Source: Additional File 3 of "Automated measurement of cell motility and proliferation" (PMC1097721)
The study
The authors describe a system that images live cells in 384-well plates inside an incubated chamber on a microscope, then outlines and tracks them by software. They test it on two human osteoblast-like lines, KM101 (bone marrow stroma) and MG-63 (osteosarcoma), on plastic coated with different extracellular matrix compounds.

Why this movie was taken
It is an annotated example of the tracking software at work, taken from the upper left (laminin-coated) panel of Additional File 1. That file shows both lines; this one is probably KM101, but the caption does not say. Single-panel transmitted brightfield, 10× objective, no fluorescent marker. Pale outlines are the software's object boundaries; lines join successive object centroids. On-screen text says two cells are followed first, with one black and one white track; others are green, and segments erase after 10 scans. A cyan track also appears; the available text does not explain it. One scan about every 30 min, 70 scans, clock printed; explanatory text covers some frames. No scale bar.

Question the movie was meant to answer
How does the tracking software deal with cells as they move, meet and separate?

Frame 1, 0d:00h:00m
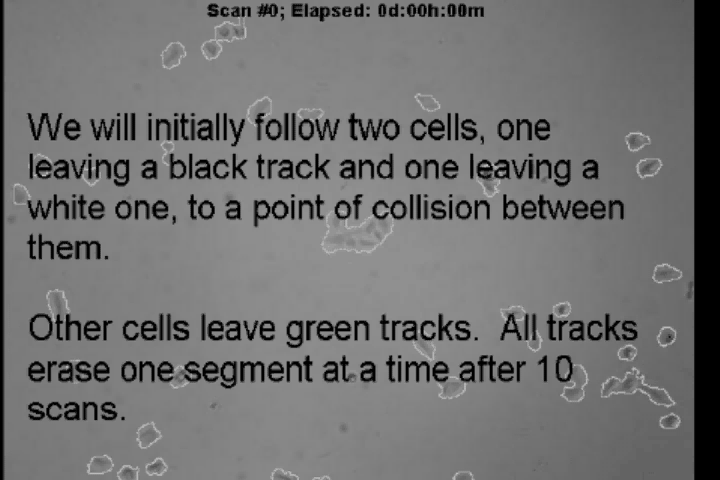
Human osteoblast-like cells, probably the marrow stromal line KM101, are attached to laminin-coated plastic at low density, with open substrate on which to crawl. In adherent cells generally, integrins such as α3β1 and α6β1 bind laminin and couple it to actin. Actin polymerisation pushes a lamellipodium forward, new adhesions grip, and myosin II contraction with adhesion release brings up the rear. Direction persists while front–rear polarity holds, and contact can stall or redirect a cell, or let it adhere to its neighbour.

Many cells are still compact and rounded or oval, while a few are elongated, such as the one at the left of the field, so spreading and polarity already vary between cells. That may reflect recent plating, but one frame cannot separate incomplete spreading from a naturally compact shape. Most cells appear to be alone, but some already touch: one large outline near the centre seems to enclose several cells, and another joins a chain at lower right. An outlined object is therefore not always one cell, which is the difficulty the experiment probes: keeping identities through collision, separation and perhaps division. No tracks exist yet, so motility is not yet shown, and the caption hides some cells.

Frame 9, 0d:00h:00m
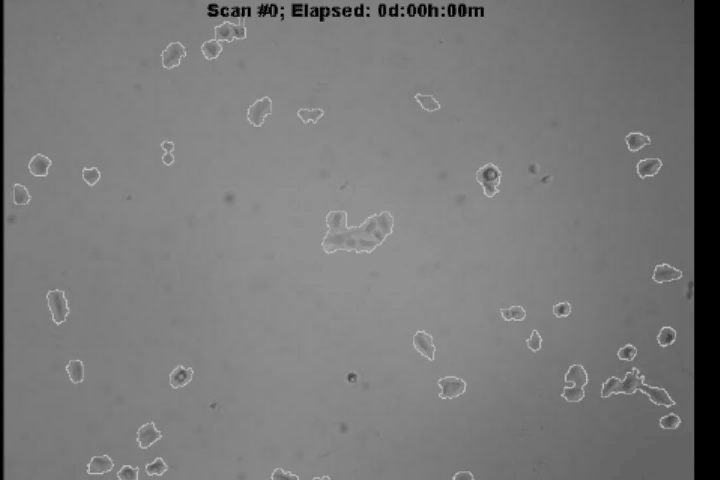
No biological time has passed: this is the same scan with the caption lifted, so the cells have not moved or changed shape. The clear view strengthens the earlier reading that the central outline holds a group, because about six or seven darker bodies, probably individual cells or their thick nuclear regions, lie side by side within one continuous boundary. These cells are probably spread thin and touching at their edges. They could be descendants that stayed together after division, or cells that settled or crawled together; a still frame cannot say which, nor whether cadherin junctions hold them.

Several smaller outlines are two-lobed, which fits recent daughters, two neighbours in contact, one constricted cell, or faint debris that the software has outlined. Three dark, round, ringed bodies stand out: one at upper right with a small extension on one side, one at lower left, and an unoutlined one below the central group. Each may be rounded for mitosis, loosely attached or dying. Most other cells are solitary with bare laminin-coated substrate around them, so collisions will require migration.

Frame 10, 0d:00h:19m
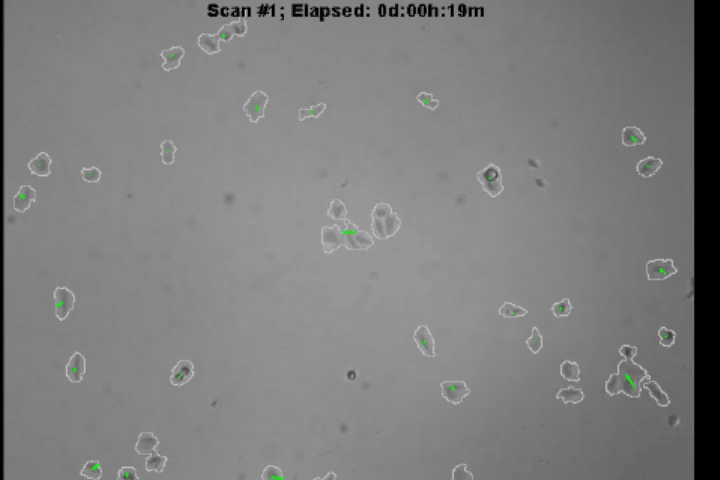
The cells are motile and their contacts change quickly: within 19 minutes, groups come apart and others form, while most solitary cells shift only a fraction of a body length. The central group now has three outlines, with its right-hand cells displaced outward, so the cells were probably held by weak or short-lived contacts, although thin processes could still bridge the narrow gaps. The pair at lower right has separated into two cells; they could be recent sisters or neighbours.

The ringed cell at lower left now shows two dark bodies inside one oval outline, with no neighbour close by. That fits a mitotic cell caught in cleavage, although the furrow itself is not resolved. The ringed cell at upper right stays round.

A solitary cell at lower right has joined the adjoining cluster while the chain's elongated member gained its own outline. The long centroid steps here and in the central group therefore mostly reflect regrouping, not fast crawling. Two small two-lobed objects have changed outline only: the faint marks inside stay put, so this is not a cell reshaping. A small cell below the chain loses its outline but remains faintly visible, so this is not evidence of death.

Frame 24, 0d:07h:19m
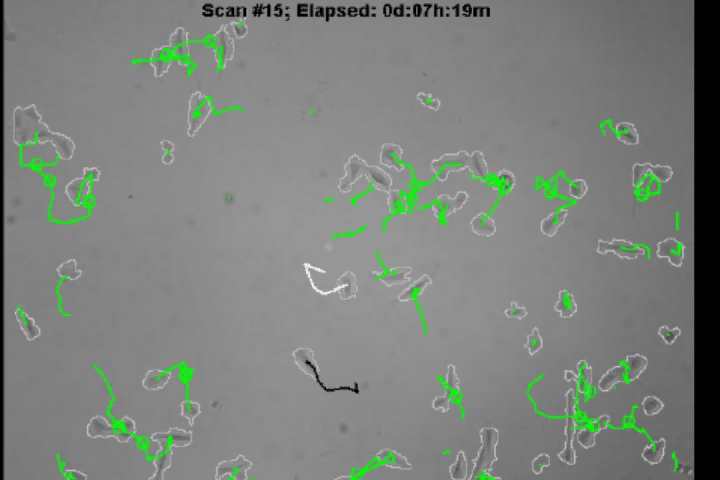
The cells have shifted from local shape changes to sustained crawling, with polarised bodies covering several body lengths in seven hours. The black-tracked cell shows this best: at 19 minutes it was a small, dark, round, unoutlined body. It flattened over the next two to three hours, then elongated and crawled left and upward, consistent with integrin adhesion and actin-driven spreading coming before front–rear polarity. The white-tracked cell apparently came off the lower edge of the central group at about 4 h 49 min. It is motile too but less persistent, reversing its sideways course below the group.

That group has loosened into a broad arc, so its contacts did not hold it as a stable sheet. At lower left, the two bodies that replaced a round cell at the start spread side by side and parted by 4 h 49 min, as daughters would. Below and right of the central group, one outline became two-lobed by 1 h 19 min and its two cells then moved apart; no rounding was seen, so overlap is as likely as division. A flat cell has left the ringed body at upper right, which is still round after seven hours, making ordinary mitosis unlikely. Several small bodies barely move and may be debris or non-viable cells.

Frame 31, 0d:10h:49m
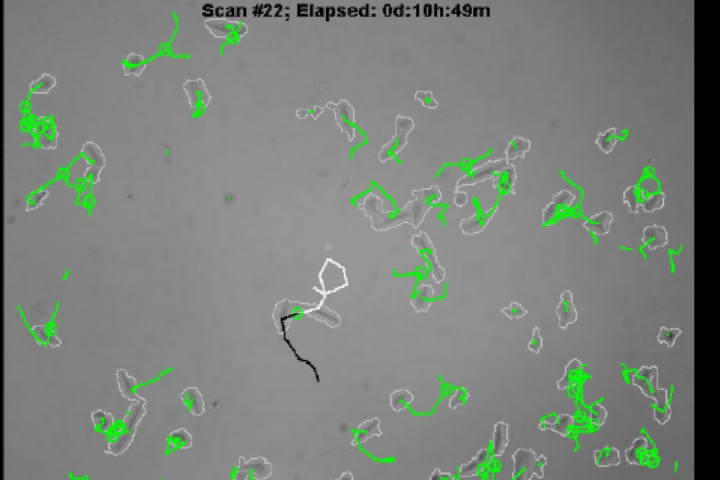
The two followed cells have now met. The white-tracked cell completed a loop, then turned down toward the black-tracked cell, which was still crawling upward; they were separate at 9 h 49 min but shared an outline by 10 h 19 min. The black track's sharp sideways hook is therefore the jump to a merged centroid, not a turn. Two distinct bodies persist inside the outline, so this is contact, not fusion, and chance wandering explains it without attraction. Both have reshaped since touching, but it is too early to tell whether they will adhere or repolarise and part, as in fibroblast contact inhibition of locomotion.

Contacts elsewhere are brief: two cells below the central group joined by 7 h 49 min and were clearly apart by 9 h 49 min, and a pair farther right also merged and separated. This supports weak adhesion, with crawling forces probably breaking contacts. Two cells have left the central group upward, while the small bodies to its lower right barely move.

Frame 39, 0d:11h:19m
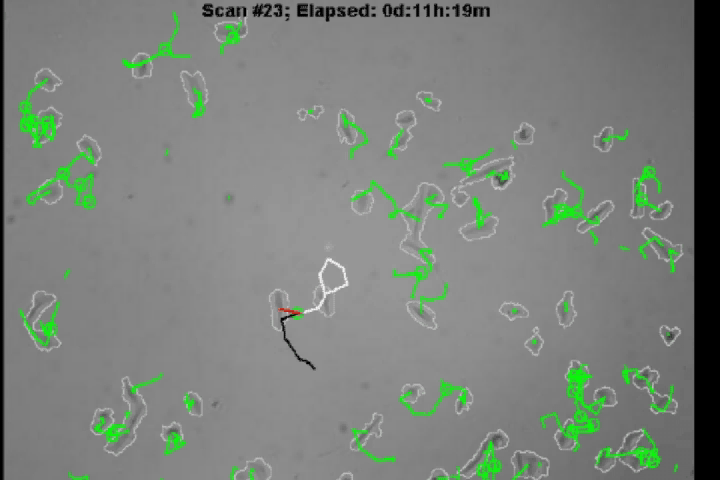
The two followed cells have parted, so their contact was transient: they shared an outline at 10 h 19 min and 10 h 49 min but were separate at 9 h 49 min and 11 h 19 min, which puts contact at roughly 30 to 90 minutes. Both have drawn into upright, nearly parallel bodies with bare substrate between them, and the right-hand cell has swung round and shifted upward. Each probably pulled back to its own side, the black-tracked cell to the left and the white-tracked one to the right. Lost protrusion at the contact and traction elsewhere could do this, as in contact inhibition of locomotion, but one scan cannot show lasting repolarisation.

The central group is exchanging partners too. Its left-hand cell has detached and rounded, the remaining part now touches the elongated cell below, and that cell has lost its own lower neighbour. To the right, a flat cell has left the elongated cell, while the dark body stays attached, so contacts differ in stability.

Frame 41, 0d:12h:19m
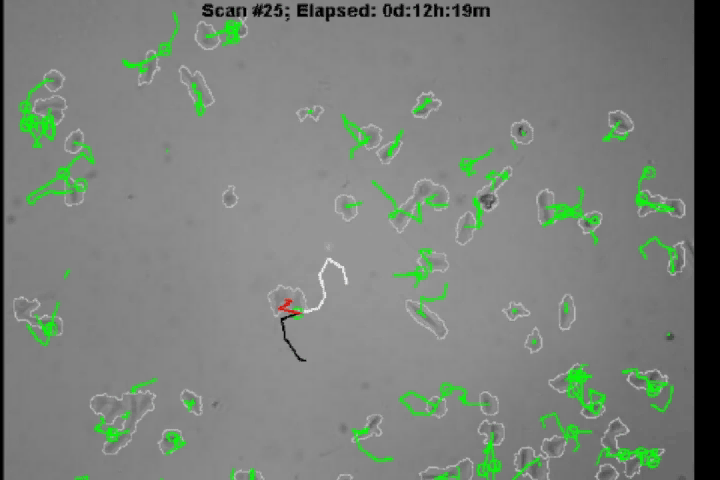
The two followed cells have met again, so their parting did not lead to lasting avoidance. The right-hand cell broadened and moved back toward its neighbour, and by 11 h 49 min the cells touched at their tips, with the tracked centroid already lying between them; one broad outline encloses both by 12 h 19 min. The gap between contacts therefore lasted less than an hour, and any repolarisation after the first was brief or incomplete. Chance re-encounter, or a thin process left between them, could explain the return; attraction is not needed.

The central group again shows how short contacts are: its link to the cell below lasted through 11 h 49 min, then broke, and that cell is now compact. At lower left, by contrast, neighbours have joined into one broad cluster. The dark ringed body has shifted about a body length with its attached cell, probably carried by it.

A small dark body left of centre has gained an outline, but it has kept its place and darkness throughout, so it is not a cell spreading. Small stationary bodies right of centre likewise keep their position while their outlines change, so those changes cannot be read as protrusions.

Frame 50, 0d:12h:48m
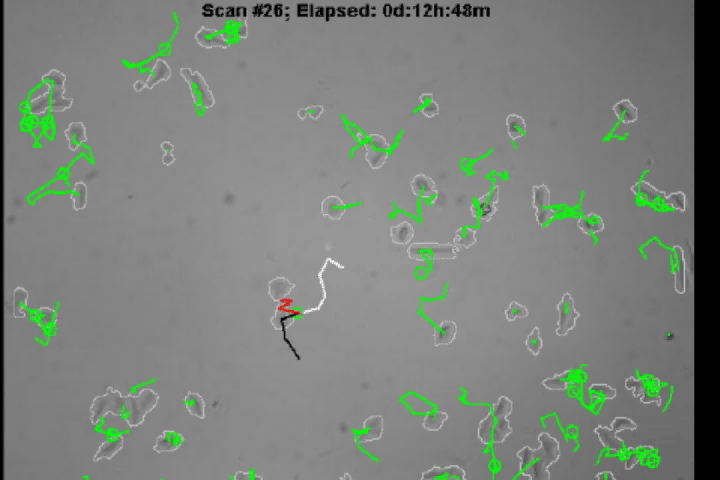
The followed cells are still in contact, but only just: one is broad and rounded above, the other smaller below, and their outlines meet at a narrow neck. The track still ends between them, so the software treats them as one object. They have been joined since 11 h 49 min, about an hour so far. The pair's axis has turned from side-by-side to upright, so the cells probably pivoted around their contact while pulling in different directions, but which is which is no longer certain from shape. The caption says the right-hand cell was ignored as a flash during the brief split at 11 h 19 min. That is a tracking gap, since the cell was visibly present.

The central arc has broken into two compact cells, consistent with retraction after release. Below it, a compact cell has stretched into a bar while the long oblique cell has drawn in, so shape can reverse within half an hour. The lower-left cluster has shed a member, while two cells above the central group now share an outline.

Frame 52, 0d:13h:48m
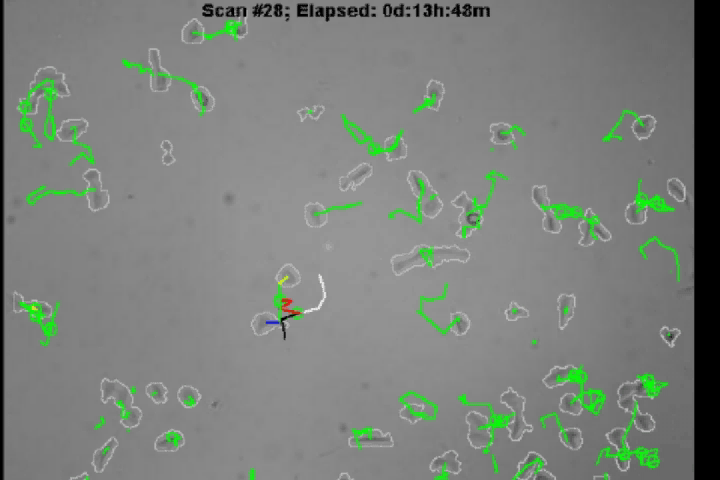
The followed cells have parted and are drawing away from each other. Each had its own outline by 13 h 18 min, so the second contact, present from 11 h 49 min to 12 h 48 min, lasted roughly one to two hours. Since then the lower cell has crawled left and the upper one has shifted up and slightly right, leaving bare laminin between them. Their movement apart fits renewed protrusion on the free sides, though their earlier re-meeting warns against calling it lasting repolarisation.

Other contacts stay brief. Two cells at upper left touched at 13 h 18 min and separated by 13 h 48 min, one becoming compact. The pair above the central group has split into widely spaced cells, and the lower-left cluster has dispersed further. Near the bar-shaped cell, a compact cell fanned into a triangle within 30 minutes, probably by lamellipodial spreading, and joined it end to end.

Farther right, a compact cell has elongated and become V-shaped with two bodies, possibly a division; overlap with a neighbour is equally plausible. A stationary small body lost its outline but remains faintly visible.

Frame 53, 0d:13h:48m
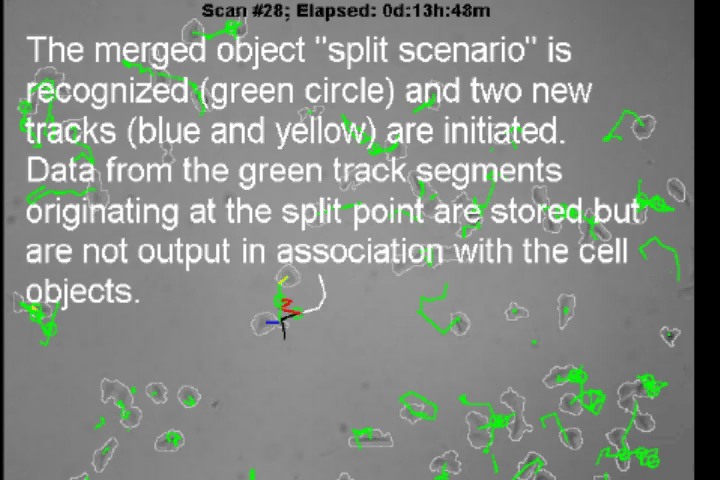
No biological time has passed: this is the same scan with a caption laid over it, so no cell has moved, spread or changed contacts.

The caption shows how the cells' behaviour sets the limits of the measurement. Two cells that touch, reshape and pivot lose the features that distinguished them, so the software starts a new track for each cell after the split rather than guess which is which. The links from the split point are also left out of the output, sensibly, because a jump from a shared centroid to one cell's own centroid is not crawling.

Each new track already has one short step behind it, which agrees with the cells having been separate by 13 h 18 min.

A split is also not proof of division. This pair arrived as two cells, whereas a dividing mother would also leave two objects, so a track that forks needs evidence of rounding and cleavage before it can be counted as proliferation.

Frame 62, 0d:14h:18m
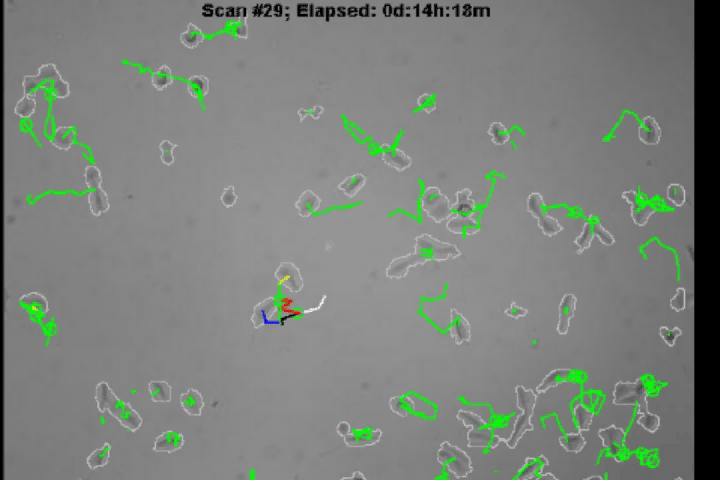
The followed cells are no longer separating. The lower cell has broadened and tilted upward beside its neighbour, so its track turns up instead of continuing left, while the upper cell has spread a little with little net movement. Their outlines remain separate but the gap has narrowed, which weakens my reading of protrusion mainly on the free sides; polarity probably changes faster than these half-hour scans resolve.

Elsewhere, a compact cell right of the pair has stretched obliquely, and two lower-left neighbours now share one long outline. At upper left, a cell that was elongated behind the caption is now compact, round and darker. That could be contraction or early mitotic rounding; a later cleavage would decide.

The joined bar and triangle remain in contact, and the V-shaped object keeps its two limbs in one outline, without resolving division versus overlap. The left-hand object has a clearer waist: its upper lobe is a small body that has not moved since the start, and its lower lobe is a crawling cell that has run up against it.

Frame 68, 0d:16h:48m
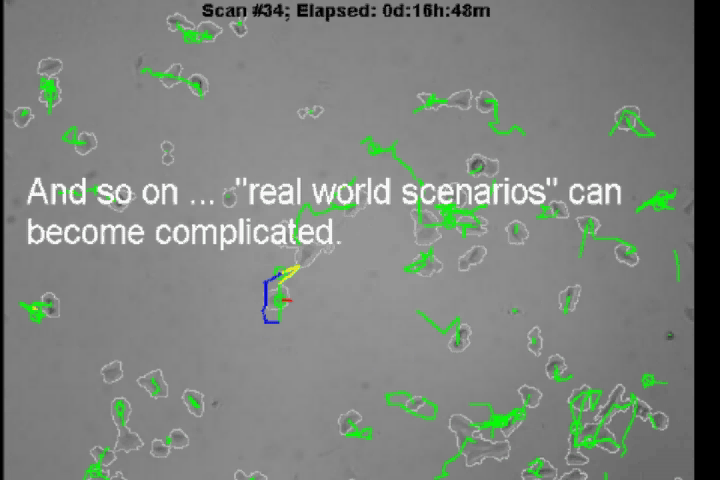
The contacts are still turning over: the followed cells have met a third time, parted, and exchanged partners. The upper cell drew away and by 15 h 18 min had contracted into a small dark body, then respread. The lower cell crawled upward, stretched sideways and touched it, so one outline held both at 16 h 18 min. By 16 h 48 min they were apart again: a third cell that had crawled down now shares the upper cell's outline, while the lower cell is compact below.

The V-shaped object split by 15 h 18 min into a long spindle and a compact cell. The spindle then shortened upward, probably by rear retraction, as the other crawled away. Its waisted neighbour separated into two compact bodies by 16 h 18 min. Neither split shows clear rounding and cleavage, so divisions remain unproven.

The dark ringed body has moved up and out of the central cluster with a flat cell, consistent with being carried. The rounded upper-left cell remains dark without visible cleavage after 2.5 h, weakening my mitotic suggestion. At the left, the crawling cell has left the stationary body behind and is now compact with a dark centre, perhaps contracted or entering mitosis.

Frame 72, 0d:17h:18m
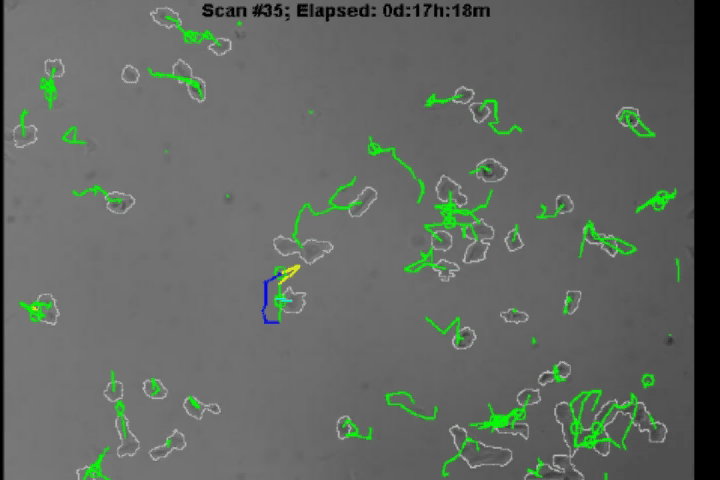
Contact exchange continues, and with the caption gone the followed group is easier to read. The newcomer and the upper cell lie side by side as two bodies in one outline, supporting contact without fusion. The lower cell stays separate, but within 30 minutes it has changed from compact to broad and angular and shifted rightward over free laminin. Renewed lamellipodial protrusion on that side probably drives this. A new track starts on it here, as expected after its parting from the upper cell.

In the central cluster, the broad flat outline has resolved into a compact outlined cell and a fainter one at the old site that has lost its outline. It was therefore probably two overlapping cells, not one cell contracting. Two cells to the right have meanwhile joined in one waisted outline. At lower left, a linked pair has come apart, while two neighbours there now share an outline.

Farther right, two small stationary bodies exchange outlined and unoutlined states without moving. The scene has dimmed at this scan, and faint cells can drop out of detection, so neither spreading nor loss of a cell is implied.

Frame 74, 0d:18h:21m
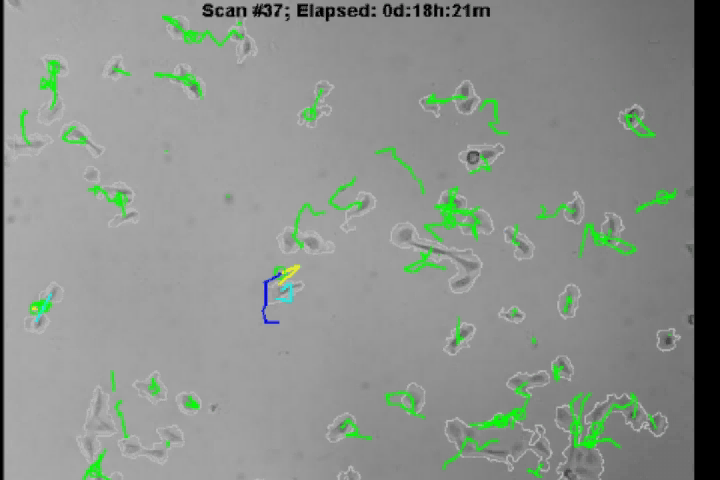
The cells keep exchanging contacts, and some now stretch while still linked. In the central cluster, two neighbouring outlined objects at 17 h 51 min have become one by 18 h 21 min, because a long thin dark process joins a rounded body to cells at its other end. This is probably a trailing tail or tether that has not released, or one very elongated cell; its length makes late cytokinesis unlikely.

The followed lower cell has not kept its rightward course: it turned up, then left, so the rightward protrusion did not become lasting polarity. The newcomer and upper cell still lie side by side, making their contact about 1.5 h so far.

At the left, the compact cell that had a dark centre at 16 h 48 min became two-lobed by 17 h 51 min and is now two elongated cells. That order, rounding then two lobes then spreading, fits division better than overlap, although no furrow is resolved. Above the followed group, faint stationary marks have gained a larger outline as the image brightens, and at far right a stationary dark body gains one too; neither is evidence of spreading.

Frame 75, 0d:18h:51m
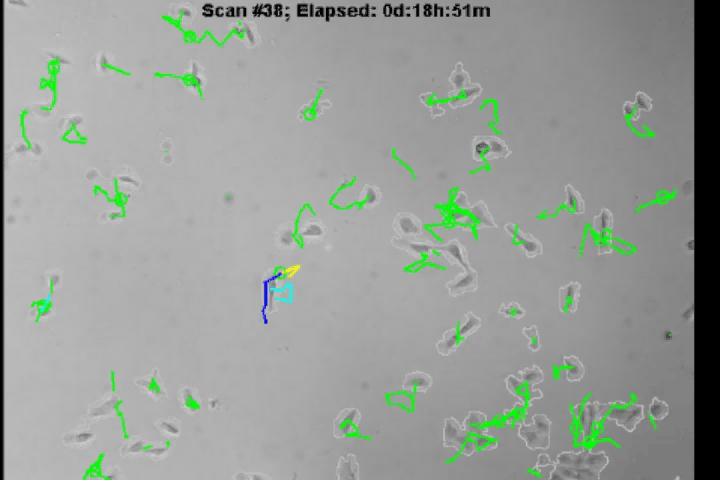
The central tether has resolved within half an hour. The rounded body is now a separate oval cell, while elongated cells below it remain linked by narrow ends. This fits adhesion release and contraction, and suggests the long process included overlapping cells rather than one very elongated cell.

At lower right, the large clusters have broken up: one now forms several outlined objects, while the other has lost its thin arch and a compact cell at its right end. The waisted pair above has folded into a more compact shape without separating, so contacts pivot as well as break.

The followed lower cell has stretched upright and shifted left, another change of polarity; the newcomer and upper cell remain neighbours. At upper right, a solitary cell that had been compact since about 16 h 48 min has become two-lobed with a waist. With no neighbour nearby to overlap it, this is probably a division, though contraction of one cell could look similar at first.

A small stationary body at right is outlined again with its faint upper part included, and the far-right dark body has lost its outline; neither has moved, so these are not protrusion or retraction.

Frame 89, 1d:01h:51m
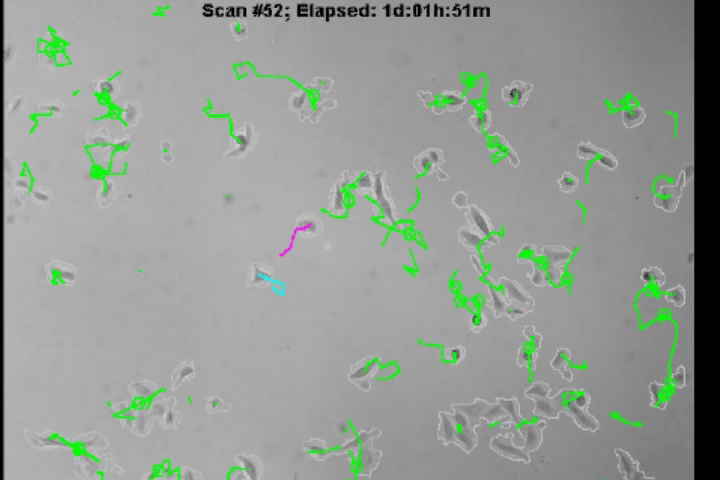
The cells are now dividing repeatedly as they crawl. Below the central cluster, a spindle-shaped cell became dark and round by 19 h 51 min, was two small bodies by 20 h 51 min and two elongated, separate cells by 21 h 21 min. The flat cell attached to the dark ringed body rounded by 20 h 21 min and was two bodies 30 minutes later, while the ringed body stayed round. Similar sequences occur at the left edge, at lower left and in the lower-right group, at least five in all. Adherent cells generally loosen their grip on the matrix before rounding for mitosis (PMC10104879), which explains the sudden compact shapes.

The followed group has dispersed: the newcomer and upper cell pulled a thin tail between them at 19 h 51 min and were apart by 20 h 21 min. The newcomer, now compact, has crawled up and right, while its former partner probably joined the central cells. The lower cell moved back and forth before fanning out toward the upper left, so its polarity remains short-lived.

At far right, the dark body stayed still until a flat cell reached it, then moved up with that cell, which suggests attachment and passive transport. At lower right, the clusters broke apart and re-formed as a branching group.

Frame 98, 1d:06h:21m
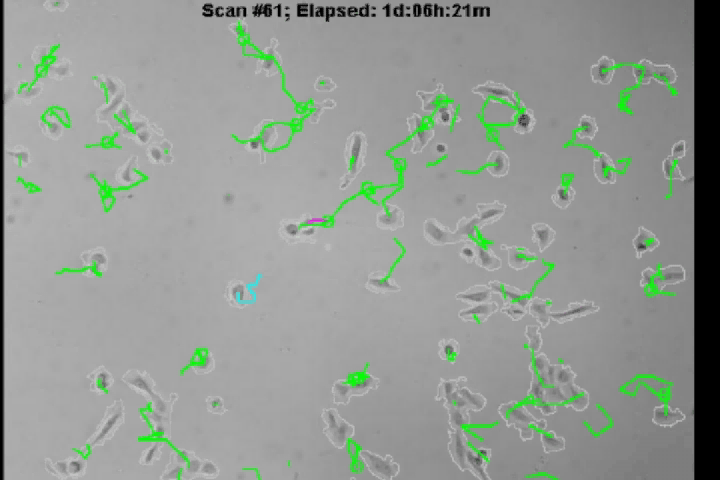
The cells keep proliferating while migration rearranges the population. Right of the central group, two spindle-shaped neighbours both became dark and round by 1d 02h 21m; by 1d 02h 51m three or four small bodies stood there, which flattened over the next hour or so. This fits division of at least one and probably both. Lower down, another spindle became two round bodies by 1d 02h 51m and two flat cells by 1d 03h 51m.

Above and right of the central group, an elongated cell was round at 1d 03h 21m and had given way to several dark bodies at 1d 03h 51m, and an upper-left cell followed the same course. The furrows fall between scans and crowding hides some daughters, but rounding, doubling and respreading in that order are hard to explain by lost adhesion alone.

The compact newcomer from the followed group crawled right, met a central cell by about 1d 04h 51m, and now shares an outline with another body. The followed lower cell stretched sideways, then compacted. The central cluster has loosened again, so repeated contact and new daughters have still not produced a stable sheet.

